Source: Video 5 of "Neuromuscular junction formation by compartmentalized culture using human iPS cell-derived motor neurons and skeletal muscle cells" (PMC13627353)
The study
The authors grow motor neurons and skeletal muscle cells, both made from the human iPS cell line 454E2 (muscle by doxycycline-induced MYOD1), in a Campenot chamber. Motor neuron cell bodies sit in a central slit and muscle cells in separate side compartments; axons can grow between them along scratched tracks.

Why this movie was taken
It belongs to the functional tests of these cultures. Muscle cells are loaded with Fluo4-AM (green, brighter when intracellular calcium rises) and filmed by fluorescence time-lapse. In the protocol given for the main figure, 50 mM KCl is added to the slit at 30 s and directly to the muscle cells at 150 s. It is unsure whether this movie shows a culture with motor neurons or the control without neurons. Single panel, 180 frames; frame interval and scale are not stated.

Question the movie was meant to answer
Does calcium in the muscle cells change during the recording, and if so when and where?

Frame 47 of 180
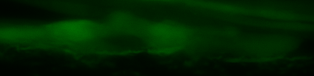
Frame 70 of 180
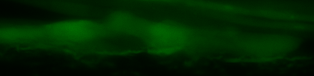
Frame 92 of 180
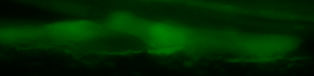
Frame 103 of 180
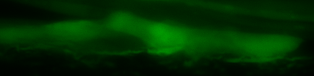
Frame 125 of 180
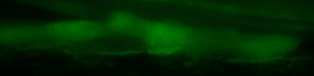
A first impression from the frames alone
One band of muscle makes a slow, self-ending calcium transient with no fast phase, while the adjacent swelling stays nearly flat. Seen: Fluo4 climbs slowly from about frame 30, faster after about 81, crests around 107-110 and falls to a near-level tail by 140-153. All parts of the band rise and fall together, with sharp lateral limits. Established: RyR1 release driven by an action potential is far faster, and IP3-linked slow signals reported in cultured myotubes follow a fast phase, which was not seen here. Inference: at a likely one frame per second this is a minute-scale event in one syncytial cell or a coupled group. It could come from IP3-driven release, store-operated or leak entry, or weak sustained depolarization. Its timing between the two presumed potassium additions makes it easy to mistake for a neural response, or to dismiss as noise.

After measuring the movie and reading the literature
Slow muscle calcium rise already plotted as response
One band of cultured human muscle really does show a slow, minute-long calcium rise and fall, but the authors already plot it as an example of a muscle cell responding to motor-neuron stimulation, and these movies alone cannot show whether the neurons caused it.

The limits come first. No pharmacology, sham addition or nerve-free movie is available, so the cause of this event cannot be decided here, and the main Figure 5 image could not be opened.

The event itself is real. In S5 one continuous band of muscle brightens slowly to 1.8-2.7 times its starting signal, crests at frames 108-112 and returns to 1.2-1.4 times before the direct-potassium response at 153. The swelling on its left only rises 9% early and then declines. The cell-free strip changes by four grey levels, in step with the band, as glare would. Drift is at most 0.2 pixel and no frames repeat. The climb is never faster than about 2 grey levels per frame, while the later potassium step in the same places reaches 12-32. Whole-event lags are within half a frame, which fits one syncytial cell but does not exclude coupled ones. Two details need correcting: the creep begins at frame 1, and a smaller second event peaks at frame 57 at the upper right.

It is not new. Supplementary Figure S3B plots this movie's trace as responsive cell 5 beside flat cell 6, and the text attributes such transients to motor-neuron stimulation.

Is that attribution safe? In S5 alone the timing is compatible with it: 9% of the rise is complete around frame 25 and 10% at frame 31. The slow course and acceleration around frame 83-87 are unlike a fast synaptic twitch, but sustained potassium could drive a summed response. Across other movies the same detector finds 16 units in S1, 14 in S2, 3 in S3 and none in S4 or S6. A disturbance at frame 62 and a final response at about 304 suggest two frames per second with additions at 30 and 150 s. On that inferred clock, 13 of 30 units in S1 and S2 had completed at least a quarter of their rise about 3 s before the addition, and 4 at least half. That speaks against the addition as the starter of those events. But 29 of 30 peaked after it, between 35 and 86 s, and none later, a clustering that speaks against freely spontaneous activity. Units are patches, not proven separate cells, and dim clipped backgrounds in S1 and S2 weaken fold changes. I therefore put non-synaptic slow activity (spontaneous or handling-triggered) at 45%, neural drive at 40%, potassium leak at 10%, and the rest to artefact.

Mechanism is untested. Slow IP3-linked signals peaking 60-100 s after depolarisation are known in myotubes. Comparable human cocultures used toxin or curare and pre-stimulus recordings to separate spontaneous fibres; these are the controls that would settle the matter.

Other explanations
1) Motor-neuron-evoked response, the authors' reading, about 40%. For: 10% of the rise at frame 31 in S5; 29 of 30 units in S1/S2 peak after the addition; S4 and S6 have 0 events; nerve-free control reported negative. Against: slow, with no fast step, and 13 of 30 S1/S2 units already >=25% risen about 3 s before the disturbance mark. A train of motor activity under sustained KCl could still sum to a slow rise; untested.
2) Potassium leaking from slit to muscle, about 10%. For: slow ramp and clustering after the addition. Against: the left swelling stays flat yet answers direct KCl; the event ends by itself; reported nerve-free control negative; early rises in S1/S2.
3) Focus drift, movement or display effect, about 5% for contributions in S1/S2 and about 2% in S5. In S1/S2 the background is clipped to 0 and frame 62 moves by 1-1.7 px; several units start from very low grey values, so their fold changes are inflated. S5 drift is <=0.2 px.
IP3-linked release, store-operated entry and weak depolarisation are mechanisms that could sit under any of the first three; none is tested.

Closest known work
Nearest: PMC13627353 (opened, source): the same event, plotted and called responsive; nothing new remains in the observation, only an untested doubt about cause. PMC4827232 (opened, passages): states that depolarised myotubes give a fast calcium transient and a slow one peaking 60-100 s later through ATP/IP3, mostly nuclear; same time scale, but here no fast phase is seen and nuclei are not resolved. PMC6516829 (opened, passages): glutamate-evoked muscle calcium in human cocultures, reduced by BOTOX or tubocurarine, with spontaneously active fibres subtracted using pre-stimulation videos; these controls are not shown for S5. PMC4672046 (opened, passages): stem-cell myotubes with spontaneous action potentials and Fluo-4 responses; no minute-long event in passages read. PMC11222430, PMC11762734, PMC9655384 (opened, passages): related models, no match in passages returned. PMC6026899: not opened.

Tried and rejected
Focus or drift in S5: rejected. Travelling wave: not supported. Addition mark near frame 30 in S5: only a ~1% one-frame dip in the left swelling at frame 33 and no change in the field mean, not usable. Published trace from the band mask: too large; a mixed strip fits. Fold changes from single S1/S2 regions (1.75 and 3.6 x before the mark): real rises, but the baselines were 10.6 and 4.2 grey levels with clipped background, so replaced by fraction of absolute rise. My earlier 60% for intrinsic activity was lowered, because 29 of 30 units peak after the addition.

